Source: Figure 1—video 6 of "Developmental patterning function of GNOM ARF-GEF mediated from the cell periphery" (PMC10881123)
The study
The authors use live imaging of Arabidopsis thaliana seedlings to ask where in the cell GNOM (GN), a regulator of ARF small GTPases needed for developmental patterning, is found and acts, comparing it with its close homologue GNL1.

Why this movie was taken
It is one channel of a two-colour comparison of GN with VAN3, an ARF-GAP also involved in patterning. Seedlings carry GNpro:GN-GFP and VAN3pro:VAN3-mRFP. The epidermis of a dark-grown (etiolated) hypocotyl was filmed after 1 hr in 50 µM brefeldin A (BFA), an inhibitor of sensitive ARF-GEFs. This file is the red channel only, VAN3-mRFP, shown in greyscale; GN-GFP and the merge are separate movies. TIRF microscopy shows fluorescence at the plasma membrane and in the cytoplasm just beneath it. Single panel; the printed clock runs from 00:01 to 01:40 (min:s), with frames 1 s apart. Scale bar 10 µm. No untreated cell is shown in this file.

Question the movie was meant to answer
After BFA, how is VAN3-mRFP distributed near the cell surface, how does it behave over time, and how does this compare with GN-GFP in the same cells?

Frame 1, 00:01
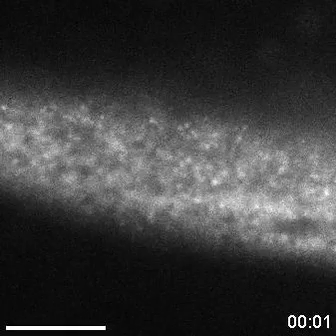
The outer cortex of an etiolated hypocotyl epidermal cell is in view: the plasma membrane and a thin layer of cytoplasm, normally streaming, pressed against it by the large central vacuole. ARF GTPases here work as membrane switches. ARF-GEFs such as GN load them with GTP, so they bind membrane and recruit effectors, and ARF-GAPs such as VAN3 trigger GTP hydrolysis and switch them off. In other work, VAN3 localises to small foci at the plasma membrane as well as to internal compartments, and its loss disrupts vein patterning. BFA does not target VAN3 directly; it jams sensitive GEFs, GN among them, in an unproductive complex with ARF-GDP on membranes. The experiment therefore asks where the GAP sits, and how it behaves, once GEF activity has been impaired for an hour.

At this moment VAN3-mRFP still occupies the cell periphery, partly as small, dim puncta and clusters scattered over the surface and partly as a diffuse cytoplasmic or membrane pool. A brighter lengthwise band flanking a lens-shaped gap is probably cortical cytoplasm excluded by an organelle or the vacuole, although uneven TIRF illumination could contribute. One frame cannot separate stable membrane foci from moving endomembranes, and without an untreated cell no BFA effect can be assigned.

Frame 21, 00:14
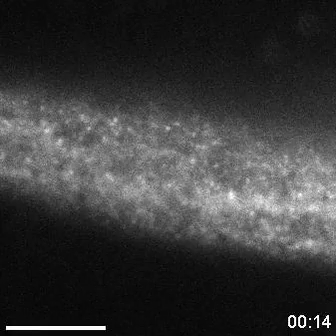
VAN3-mRFP keeps two pools at the cell periphery, and they seem to lie at different depths. At 00:07–00:08 the focus slips inward: puncta blur away over the flattest part of the surface but stay sharp along the curved flank, which lies deeper, while the lengthwise band sharpens into a smooth streak. By 00:11–00:12 the puncta are back. The foci therefore probably sit close to the plasma membrane, with the band a cytoplasmic strand slightly deeper. The momentary loss of puncta is optical, not VAN3 leaving the membrane.

The deeper cytoplasm probably also rearranges. The band stays in roughly the same place, but its bright stretches shift within seconds, and by 00:14 the lens-shaped gap has partly filled with mottled signal. Streaming past an organelle or vacuole bulge would explain this, though the focus change may contribute; fixed uneven illumination now looks less likely as the sole cause.

Puncta remain numerous after BFA, but individual ones cannot be matched confidently between 00:01 and 00:14, so their lifetimes stay unresolved.

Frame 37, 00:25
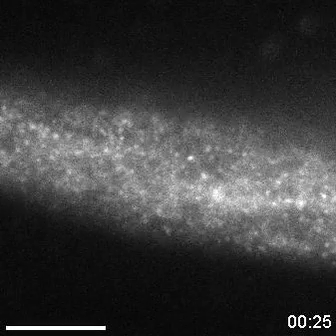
VAN3-mRFP remains punctate at the cell surface after BFA, but most foci do not hold position from one view to the next. Only about one bright focus in six is found again within 0.2 µm a second later, and after about five seconds matches are hardly commoner than chance. This fast turnover fits mobile endomembranes passing through the thin cortical layer, or brief binding at the plasma membrane, although noise also makes dim foci flicker. A minority are steadier. A punctum on the mid-cell side of the band occupies nearly the same spot from 00:16 to about 00:24, and a brighter one nearby is present from 00:23 to 00:25, dimming in between. Such sites suit tethered or membrane-attached structures, though one site could also be refilled.

Within the lengthwise band, a diffuse VAN3-rich patch builds up by 00:21 and stays in place through 00:25, becoming more compact. Holding still for about five seconds fits a pocket of cytoplasm or a resting membrane cluster better than material being swept along. At the opposite end of the visible surface a thin oblique VAN3-rich line appears at 00:24 and softens by 00:25, probably another cytoplasmic strand touching the cortex. Without an untreated cell or an endomembrane marker, the patch cannot be called a BFA-induced aggregate.

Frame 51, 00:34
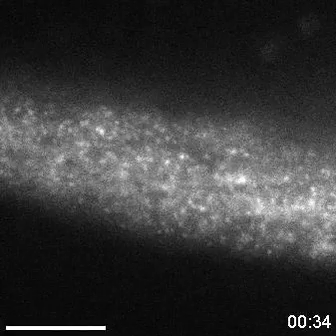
VAN3-mRFP stays punctate at the cell surface, its foci continue to exchange rapidly, and no lasting large compartment forms. The brightest punctum beside the band at 00:25 fades at 00:26, so it was a visit of a few seconds at most. The dimmer site nearby is steadier: a focus is found there in nearly every second since 00:16 and still at 00:32–00:33. A small, long-lived subset, tethered to the membrane or repeatedly refilled, therefore probably coexists with many brief visitors.

The deeper cytoplasmic pool reorganises more clearly. The band condenses into a nearly continuous streak at 00:27–00:28, then becomes broader and more broken, and by 00:32 it looks split, with a fainter second line running parallel about 2 µm toward mid-cell. A cytoplasmic strand moving or dividing would explain this; the puncta lose no sharpness here, so the change is not simply focus.

On this second line a compact VAN3-rich cluster appears by 00:33, and at 00:34 it is brighter and more elongated, within about 1 µm of the same place. It may be several endomembranes gathering on the strand or an organelle entering the TIRF layer; one or two seconds cannot establish a BFA-induced aggregate.

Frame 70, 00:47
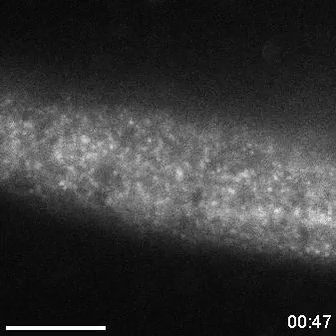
The compact VAN3-rich cluster beside the band does not last. At 00:35 VAN3 signal is spread along the parallel line it sat on, at 00:36 a shorter streak remains, and by 00:37–00:38 no cluster is recognisable. Dispersal within about four seconds argues against a stable BFA-induced aggregate and fits endomembranes carried along a cytoplasmic strand, or leaving the thin TIRF layer. A single punctum does stay close to that spot through most of 00:32–00:46, brightest at 00:39, so one focus may be anchored where the cluster passed.

VAN3-mRFP instead becomes concentrated farther along the band. A patch containing several bright puncta is present at 00:38 and stays in roughly the same region through 00:43, then loosens by 00:45 into a dimmer, partly curved array. At 00:47 the band is again a row of modest puncta and lies about 1 µm nearer the cell's flank than it did at 00:25. The cell edge does not move with it, so the strand itself is probably sliding sideways under the membrane, persisting as a route while its membrane contents change.

Elsewhere the puncta keep exchanging, and small dark areas among them at 00:47 are probably organelles or vacuole excluding the cytoplasm. VAN3 remains finely punctate; whether BFA altered this needs the untreated comparison.

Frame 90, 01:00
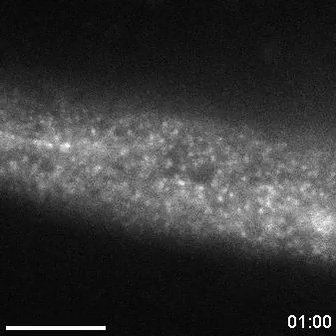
The cytoplasmic strand that forms the lengthwise band continues to slide toward the cell's flank, and VAN3-mRFP redistributes along it while the fine puncta persist. From 00:47 to 00:53 the band carries changing bright puncta and shifts by another half micrometre or so. At 00:55–00:56 its far end is dimmer and more diffuse, but at 00:57 VAN3 signal brightens there as a streak and by 00:58 as a compact patch. The patch narrows at 00:59 and at 01:00 is rounder, roughly 2–3 µm across, in nearly the same place. Endomembranes pooling there, or a thicker pocket of cytoplasm entering the TIRF layer, could explain it; a few seconds is too short to call it a BFA-induced compartment.

At 00:59 and 01:00 a thin streak with bright puncta crosses the opposite end of the visible cell surface, probably a separate cytoplasmic strand pressed against the cortex. Such lines come and go within seconds there, whereas the band has stayed visible for the whole minute and changed position only slowly, so it looks like the more persistent route. A rounded VAN3-poor gap mid-cell probably marks an organelle or vacuole displacing the cytoplasm.

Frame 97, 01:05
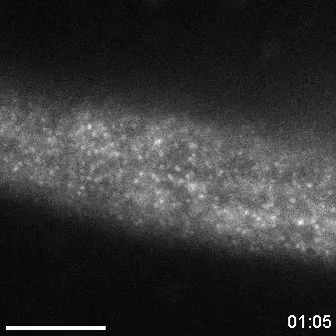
Both VAN3-mRFP concentrations seen at 01:00 disperse as the cortical cytoplasm rearranges, while the fine puncta persist across the cell surface. The compact patch at the band's far end has lost its rounded form by 01:01–01:02. Signal there is high again at 01:03, but as a broad, grainy zone, and by 01:05 it is a loose row of puncta with one brighter spot. This argues against a stable BFA-induced compartment and fits endomembranes passing through a pocket of cytoplasm. The thin streak at the opposite end is gone at 01:01, but at 01:02 a row of bright puncta lies along much the same line, so the route probably outlasts the material that filled it.

The VAN3-poor gap mid-cell lengthens along the cell axis by 01:02 and is smaller and more broken by 01:05, as expected if an organelle or vacuole bulge shifts beneath the membrane. Most puncta cannot be followed from second to second, but one mid-cell site carries VAN3 signal in nearly every second from 00:58 to 01:05. The punctate population thus probably mixes many brief visitors with a few tethered or refilled sites.

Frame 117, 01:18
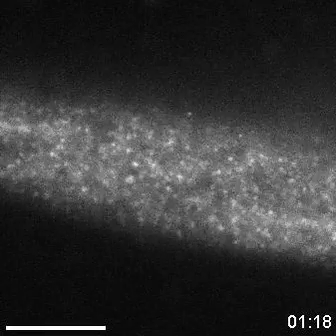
VAN3-mRFP keeps the same overall distribution, many fine puncta over a diffuse pool, but a few sites hold their VAN3 signal much longer than the rest. A tight group of two or three bright puncta stands out mid-cell at 01:06–01:07 and is dimmer at 01:08. It then remains as a bright focus or close pair within about half a micrometre of the same place through 01:11, and is gone by 01:13. VAN3 signal has been present at this site since about 01:01. Roughly ten seconds in one place suits endomembranes docked or held near the membrane better than membranes merely passing. A short row of puncta, partly merged into an elongated cluster, appears at 01:13; by 01:16 the row has gone, but a single punctum lies at its place through 01:18.

The lengthwise band remains VAN3-rich, with a patch at 01:13–01:16 giving way to a thinner streak by 01:18. Short streaks also lie at the opposite end at 01:12 and 01:18, where one appeared at 01:00, so strands probably keep returning to that part of the cortex. Over more than a minute, no large, stable VAN3 aggregate has formed here, but the missing untreated cell still prevents saying whether BFA changed the puncta.

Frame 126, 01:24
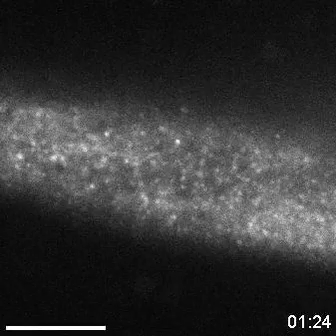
The cortical cytoplasm keeps exchanging its VAN3-mRFP contents without changing the protein's overall pattern. The strand at the end of the cell opposite the band is gone by 01:19, another visit of only seconds, which supports cytoplasm moving in and out of the TIRF layer. The far end of the band stays VAN3-rich and by 01:24 is a broad, grainy zone, while mid-cell is slightly dimmer, probably because an organelle or vacuole bulge thins the cytoplasm there.

Bright puncta here differ in how long they stay. One of a pair at 01:22 is seen for a single second while its partner remains, fading, to 01:24; a loose cluster appears at 01:23; and an isolated punctum brightens to a peak at 01:24. Endomembranes passing close to the membrane could do this, as could brief VAN3 binding; one-second sampling cannot decide. Dim puncta at the curved flank hold position for two seconds (01:18–01:19, and another at 01:23–01:24), and one site near the end opposite the band carries signal in every second from 01:21. A less mobile subset is therefore likely. VAN3 still forms no lasting large aggregate.

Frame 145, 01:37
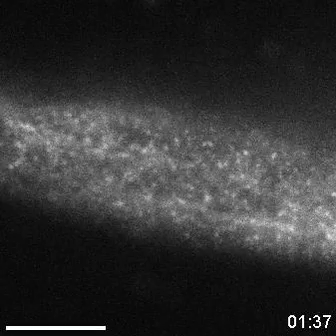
VAN3-mRFP stays in fine puncta over a diffuse pool while the cortical cytoplasm beneath reorganises into different strands. At 01:25–01:29, VAN3-rich cytoplasm lines up as a lengthwise row of puncta running from the end opposite the band toward mid-cell, bordered by darker gaps where an organelle or vacuole bulge probably displaces it. This is the longest-lived line seen at that end, and by 01:30 it has broken up. A short streak then lies nearer the cell's flank at 01:33, loosens into puncta at 01:34, is short again at 01:35, is missing from that spot at 01:36 and is back at 01:37. The cortex there seems to be a recurrent cytoplasmic route that is filled intermittently, rather than one strand that stays.

The broad, grainy zone at the band's far end also gives way to a narrower streak by 01:35–01:37, probably as the strand thins or shifts in depth. The isolated bright punctum of 01:24 has faded by 01:25–01:26, so it was a brief visit. The site near the opposite end that filled at 01:21 keeps a focus, at times a pair, until about 01:33, which again suggests a few tethered or refilled sites. VAN3 still builds no lasting large compartment.

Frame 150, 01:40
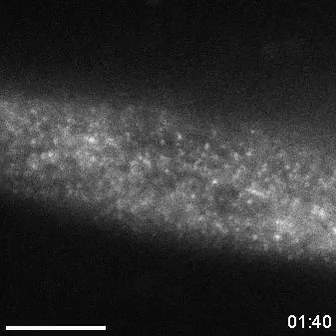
VAN3-mRFP ends the recording as it began, in fine puncta over a diffuse pool, while the cortical cytoplasm keeps exchanging its contents. The streak at the end opposite the band broadens into a grainy patch at 01:38 and disperses by 01:39. At 01:40 a loose VAN3-rich cluster lies farther toward mid-cell, but it cannot be traced back to that streak. The band also loses its narrow form, leaving scattered puncta and a bright patch at its far end. The strand now lies about 2 µm nearer the cell's flank than at 00:25, a slow slide that the cell edge did not share.

A rod about 2 µm long appears on the mid-cell side of the band at 01:40, beside a VAN3-poor gap. It may be an elongated endomembrane, or a punctum moving fast enough to smear during the exposure.

Over 100 seconds, VAN3 is still present at the cell periphery after BFA and builds no lasting large aggregate here. Total signal falls by about 15%, which bleaching could explain, and the puncta stand out from the background as clearly as before. Residence times of most foci, any BFA effect, and overlap with GN need faster imaging, untreated cells and the GN-GFP channel, respectively.

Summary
ARF GTPases recruit effectors to membranes. ARF-GEFs such as GN switch them on, and ARF-GAPs such as VAN3 switch them off. BFA traps sensitive GEFs and does not target VAN3 directly. After an hour in BFA, VAN3-mRFP at the surface of this hypocotyl cell forms many fine puncta over a diffuse pool, from 00:01 to 01:40. Only about one bright punctum in six is found in place a second later, so passing endomembranes and brief membrane binding both remain possible. A few sites keep VAN3 signal for about ten seconds or longer (from 00:16, 01:01–01:12, 01:21–01:33), as tethered or refilled sites would.

The cortical cytoplasm, probably streaming although no direction of flow can be followed, keeps rearranging VAN3-rich material. A lengthwise band persists throughout and slides about 2 µm toward the cell's flank between 00:25 and 01:40, while its contents change: a streak at 00:27–00:28, a patch at 00:38–00:43, a patch 2–3 µm across at 01:00 that is gone by 01:02. Beside it a cluster at 00:33–00:34 disperses by 00:38. Thin strands come and go at the opposite end (00:24, 00:59–01:00, 01:12, 01:18, 01:25–01:29, 01:33–01:38), and VAN3-poor gaps, probably organelles or vacuole bulges, shift between them. No large aggregate lasts.

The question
The movie answers partly. It shows the distribution clearly: after BFA, VAN3-mRFP lies near the cell surface in fine puncta and a diffuse pool, with no lasting large compartment (00:01, 00:34, 01:00, 01:24, 01:40). The behaviour is mostly fast turnover with a small long-lived subset, but one-second sampling, dim foci and the focus slip at 00:07–00:08 leave the residence times of most puncta unresolved. The comparison needs the companion GN-GFP channel of the same cell. There GN is also at the surface, as a denser mottled pattern whose bright foci stay in place more often (about 29% matched after one second, against 16% for VAN3), though signal-to-noise may add to the gap. The band is rich in VAN3 but not in GN, and fine-scale overlap is weak in this one cell.

Without an untreated cell carrying VAN3-mRFP, the movie cannot show whether BFA changed the number, brightness or mobility of the puncta. In other work on root cells, VAN3 puncta were not drawn into BFA compartments and looked unchanged after 50 µM BFA (PMC5853234), which agrees with the absence of aggregates here.

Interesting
1. The cortex keeps reorganising after an hour in 50 µM BFA: one strand slides sideways for over a minute, and others return to the opposite end (01:00, 01:18, 01:33–01:37). Trafficking routes, perhaps along actin bundles, may remain active. I am fairly sure of the rearrangement, but unsure of its basis. An actin marker and latrunculin B would test this.

2. Puncta and band respond differently to the focus slip at 00:07–00:08: puncta blur on the flattest surface but stay sharp on the deeper flank, while the band sharpens. VAN3 may occupy a membrane-proximal pool and a deeper cytoplasmic one. Confidence is moderate. Variable-angle TIRF with plasma membrane and endomembrane markers could separate the pools.

3. A few sites hold VAN3 for about ten seconds or more, for example a close group mid-cell at 01:01–01:12, amid puncta that mostly turn over within seconds. They could be docked endomembranes or preferred binding sites. Confidence is moderate that the sites persist, but low on whether each is one lasting focus. Imaging at 10–20 frames per second with trans-Golgi network and clathrin markers, with and without BFA, would distinguish these, and would also show whether the 2 µm rod at 01:40 is a tubule or a moving punctum.

